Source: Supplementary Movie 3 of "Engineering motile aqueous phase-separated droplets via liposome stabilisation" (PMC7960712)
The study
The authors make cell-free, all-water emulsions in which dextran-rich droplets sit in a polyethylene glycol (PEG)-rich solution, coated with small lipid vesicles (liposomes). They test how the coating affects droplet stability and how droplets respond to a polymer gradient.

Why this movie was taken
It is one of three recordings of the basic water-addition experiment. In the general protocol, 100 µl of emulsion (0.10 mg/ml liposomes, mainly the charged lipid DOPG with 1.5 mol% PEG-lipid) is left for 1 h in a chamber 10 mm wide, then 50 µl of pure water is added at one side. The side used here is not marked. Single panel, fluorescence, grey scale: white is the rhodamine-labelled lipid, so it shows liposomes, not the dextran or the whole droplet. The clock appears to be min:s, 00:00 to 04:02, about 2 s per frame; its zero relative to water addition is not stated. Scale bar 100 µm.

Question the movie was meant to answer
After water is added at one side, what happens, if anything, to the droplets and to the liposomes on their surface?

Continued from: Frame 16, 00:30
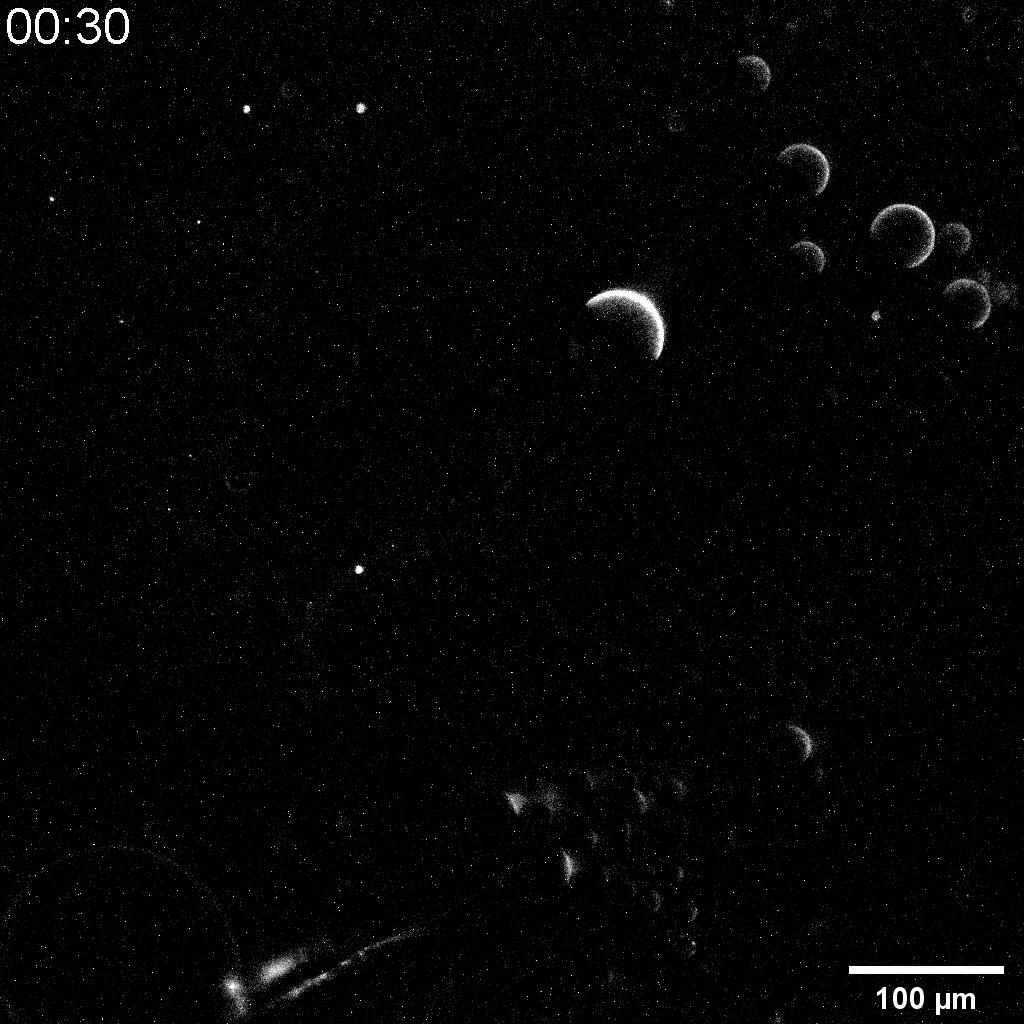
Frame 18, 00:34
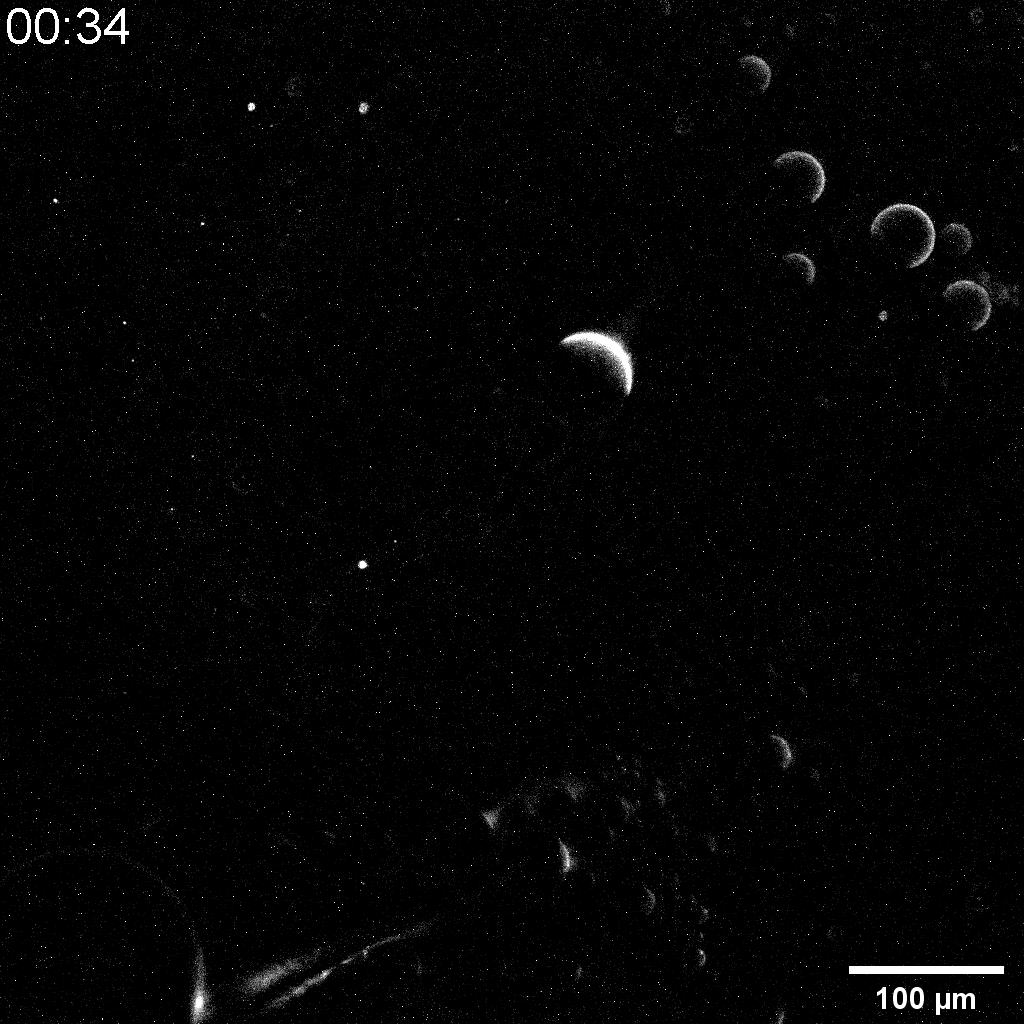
The 60 µm droplet is still accelerating and its liposomes are being compacted further at the rear. It moves about 13 µm, then nearly 17 µm, in successive 2 s steps, reaching about 8 µm/s against 6 before. Its cap narrows from about 185° to 165° of the rim, faster than before, and the veil behind it becomes clearer. Stronger rearward surface flow probably crowds the coat and may strip some liposomes away, although focus could alter the haze. The slower neighbours move at only 1.5–2.5 µm/s, and the motionless one keeps lipid around most of its rim. Cap compaction and speed therefore broadly rise together, which refines my point that capping alone does not predict speed.

The wide droplet withdraws at 5–6 µm/s, and its rim spot is drawn into a smooth, tapering cap. The patch behind stays put and the gap roughly doubles, supporting separation of a contact zone, with some liposomes left behind or held on another, unlabelled body.

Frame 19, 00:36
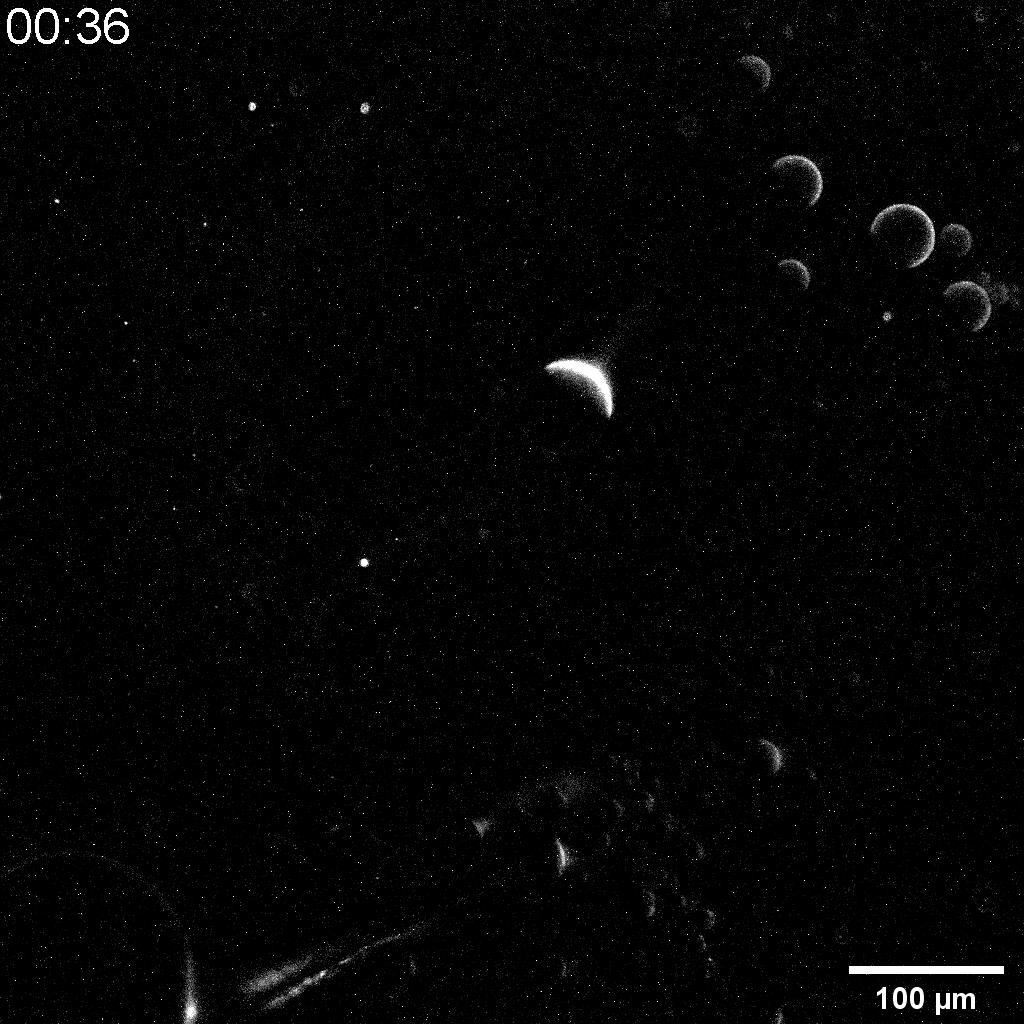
The 60 µm droplet is still accelerating bare side first, and it now appears to be leaving liposomes in its wake. It moves about 18 µm in 2 s, roughly 9 µm/s against 8 before, while its cap stays sharp-edged, draws in from about 165° to 150° of the rim and thickens toward the droplet interior. The veil has become a narrow, faint plume starting at the middle of the cap and reaching back about 40–50 µm along the path just travelled. That placement favours shedding over a focus effect: converging surface flow probably crowds liposomes at the rear pole until a few are carried off. The loss is small so far, because the cap remains bright.

The two slower capped neighbours behind move at only 1.5–2.5 µm/s and show no plume, and the largest still hardly moves, so forcing remains local.

The wide droplet withdraws at 3–4 µm/s, slower than before. Its rear lipid narrows further, and the patch behind again stays put as the gap widens.

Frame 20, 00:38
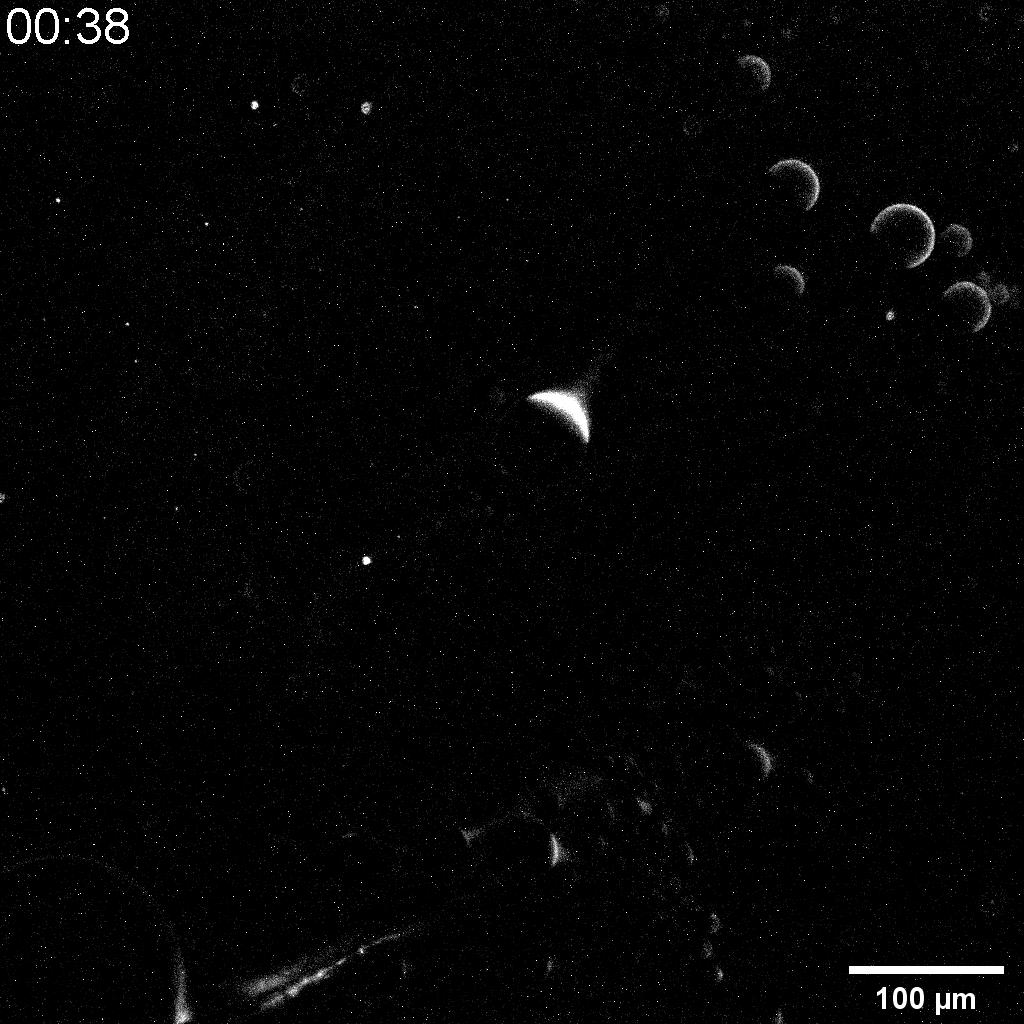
The 60 µm droplet is still speeding up, and its liposomes are being squeezed toward a single rear point. It travels about 22 µm in 2 s, roughly 11 µm/s against 9 before. The sharp ends of its cap draw closer together, from about 53 to 48 µm apart, while the middle thickens and rises into a blunt peak where the plume begins. The plume's base becomes a brighter funnel continuous with that peak, supporting shedding at the rear pole: probably, surface flow from all sides converges there and feeds lipid into the wake. The plume's far end stays roughly where it was, so the wake lengthens by about the distance travelled, while that older part fades as released liposomes probably disperse or leave the focal plane.

The capped neighbours behind still move at only 1.5–2.5 µm/s without plumes, and the largest stays still. The wide droplet withdraws at about 3 µm/s, its rear lipid still tapered and the patch behind nearly stationary.

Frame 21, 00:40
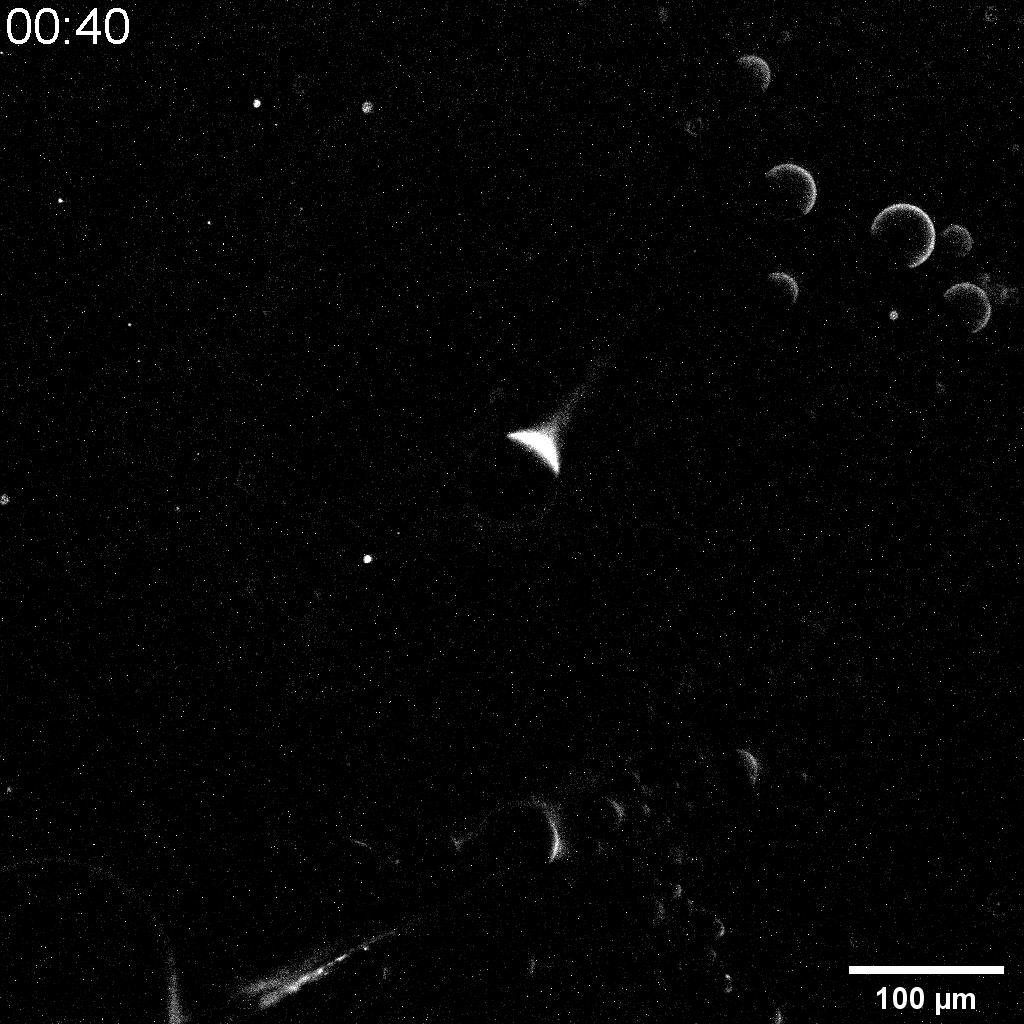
The 60 µm droplet accelerates again, and its liposome cap contracts further as the wake behind it grows. It travels about 28 µm in 2 s, roughly 14 µm/s against 11 before, while the cap's ends close from about 48 to 41 µm apart and its peak sharpens into the funnel. The bare front now shows a very faint rim that fits the original droplet width, so lipid is being gathered onto a smaller part of the rear rather than the whole droplet shrinking.

The plume lengthens again by about the distance travelled, its faint far end staying put as the droplet leaves, and its newer part is brighter. Shed liposomes are therefore left in the surrounding phase, probably drawn off where surface flows converge.

The small neighbour just behind quickens to about 3 µm/s without a plume; the largest stays still. In the group near the wide droplet, one rear patch becomes a longer arc around a faint outline, perhaps by coalescence or a focus change.

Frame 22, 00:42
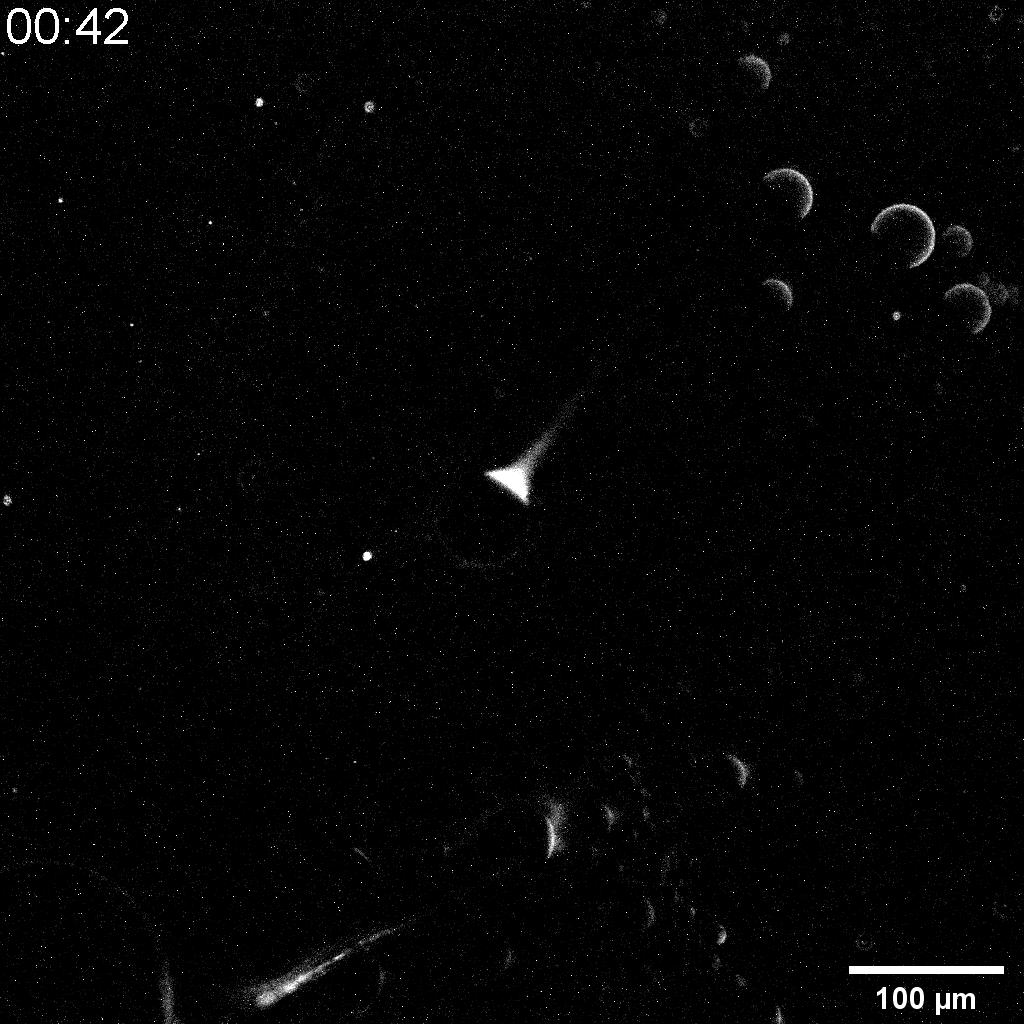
The 60 µm droplet has stopped gaining speed measurably, but its liposomes are still being swept into a smaller area at the rear. Its cap again travels about 28 µm in 2 s, or 14 µm/s, while the cap's ends close from about 41 to 33 µm apart and the former crescent becomes a compact, filled triangle. The faint front rim still traces a body about 60 µm wide, confirming that the coat is contracting and the droplet is not. Cap compaction can therefore continue without further acceleration, probably because rearward surface flow still outpaces the coat's spreading.

The plume grows brighter and slightly longer as its oldest end fades, so shedding seems to be increasing while released lipid disperses or leaves focus. The small neighbour stays near 3 µm/s and the largest remains still.

The wide droplet slows to about 2 µm/s. The nearly stationary lipid behind it loses its beaded look and gathers at one end. Nearby, the arc that lengthened at 00:40 shortens and its outline fades, weakening the coalescence reading.

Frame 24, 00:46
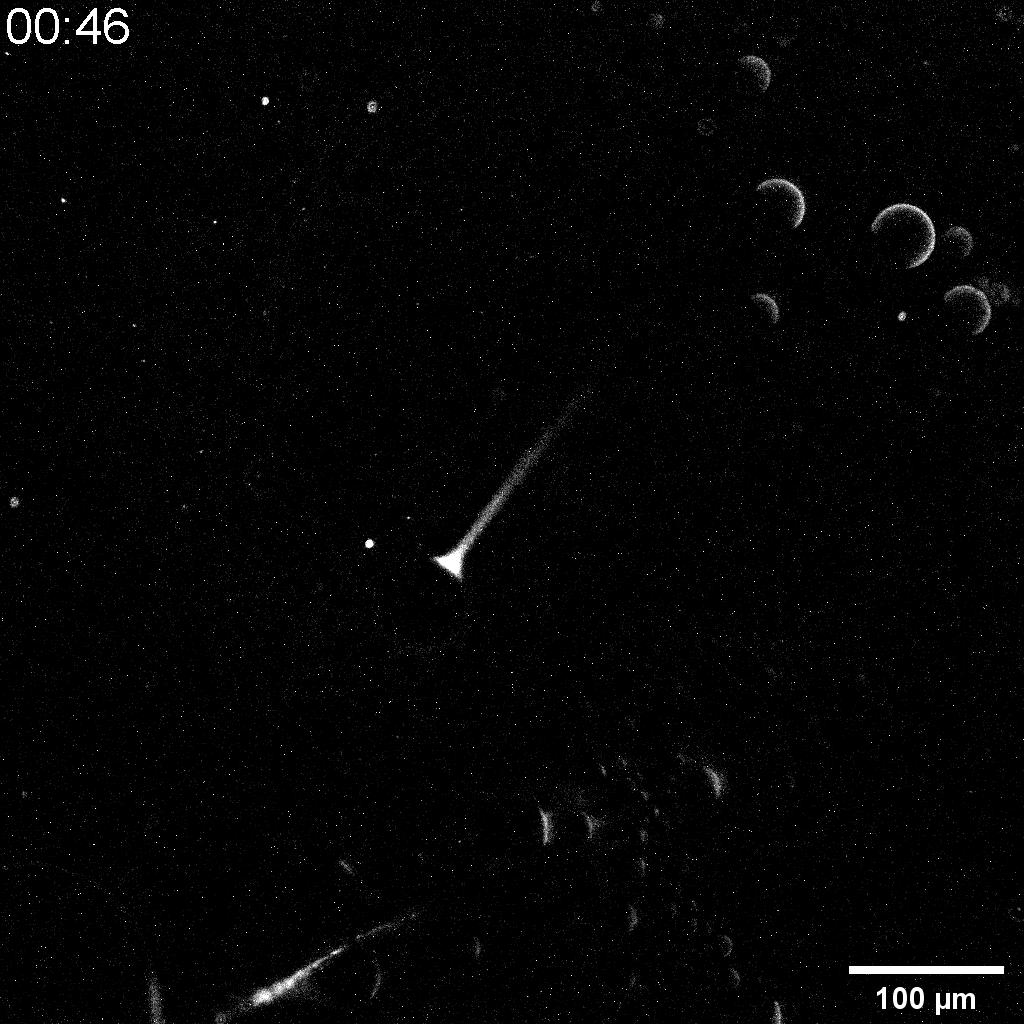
The 60 µm droplet is gaining speed again while losing liposomes into its wake. It moves about 30 µm, then 35 µm, in successive 2 s steps, reaching roughly 17 µm/s, so the steady speed at 00:42 was brief. Its faint front rim still fits the original width, but the cap shrinks from about 33 to 21 µm across while the straight, bright part of the plume lengthens to about 130 µm with its far end fixed. The cap is too bright on this display to compare its density, but the growing wake shows that my earlier view of a small loss no longer holds: compaction has probably given way to steady draining through the rear pole.

A rhodamine-bright speck beside the passing droplet shifts rearward about 3 µm, then 6 µm, faster than distant specks. A passively dragged droplet would tend to carry nearby fluid forward, so this favours rearward flow driven along the interface, although fluid displaced around the body and the background drift could contribute.

The small neighbour behind stays near 3 µm/s with its cap intact and no plume, and the largest remains still. The wide droplet withdraws at 2–3 µm/s.

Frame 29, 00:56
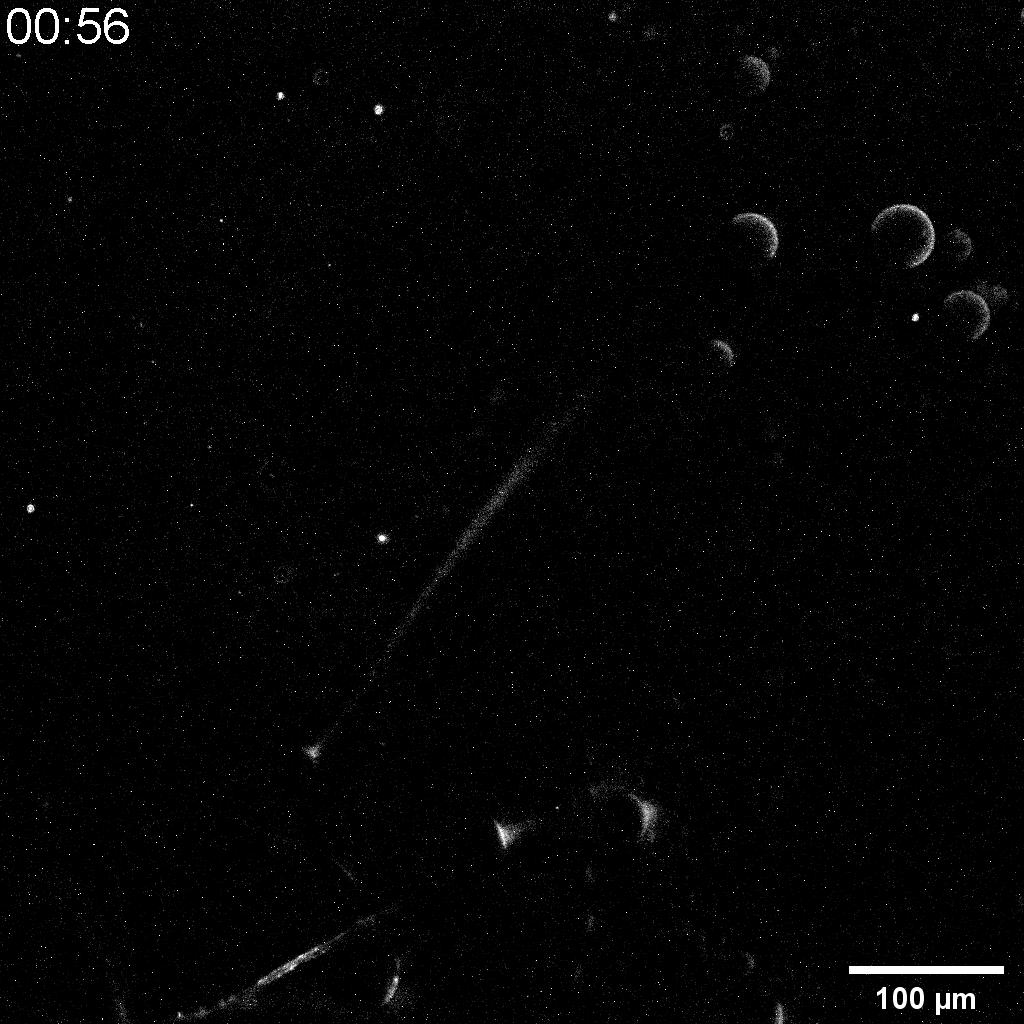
The 60 µm droplet has nearly exhausted its liposome coat and is now slowing. Its cap shrinks from about 23 to 11 µm across and dims sharply, while the wake doubles to nearly 300 µm with its far end fixed. The wake's newest part is the faintest, so shedding is falling because little lipid remains. Speed holds near 16 µm/s, then drops to about 13; since the droplet stayed fast while draining, a thick coat is not needed to keep it moving, and the local gradient may be weakening.

Near the wide droplet, one capped droplet's arc lengthens as the patch behind it vanishes at 00:50, then narrows into a bright triangle with a hazy tail. Next to it, scattered patches give way to one larger capped outline. Coalescence is likely, though refocusing could contribute, and the triangle suggests that rear-pole compaction is general.

The small slow neighbour quickens to about 4 µm/s; the largest stays still. The lipid band behind the wide droplet, gathered at one end earlier, thins out again.

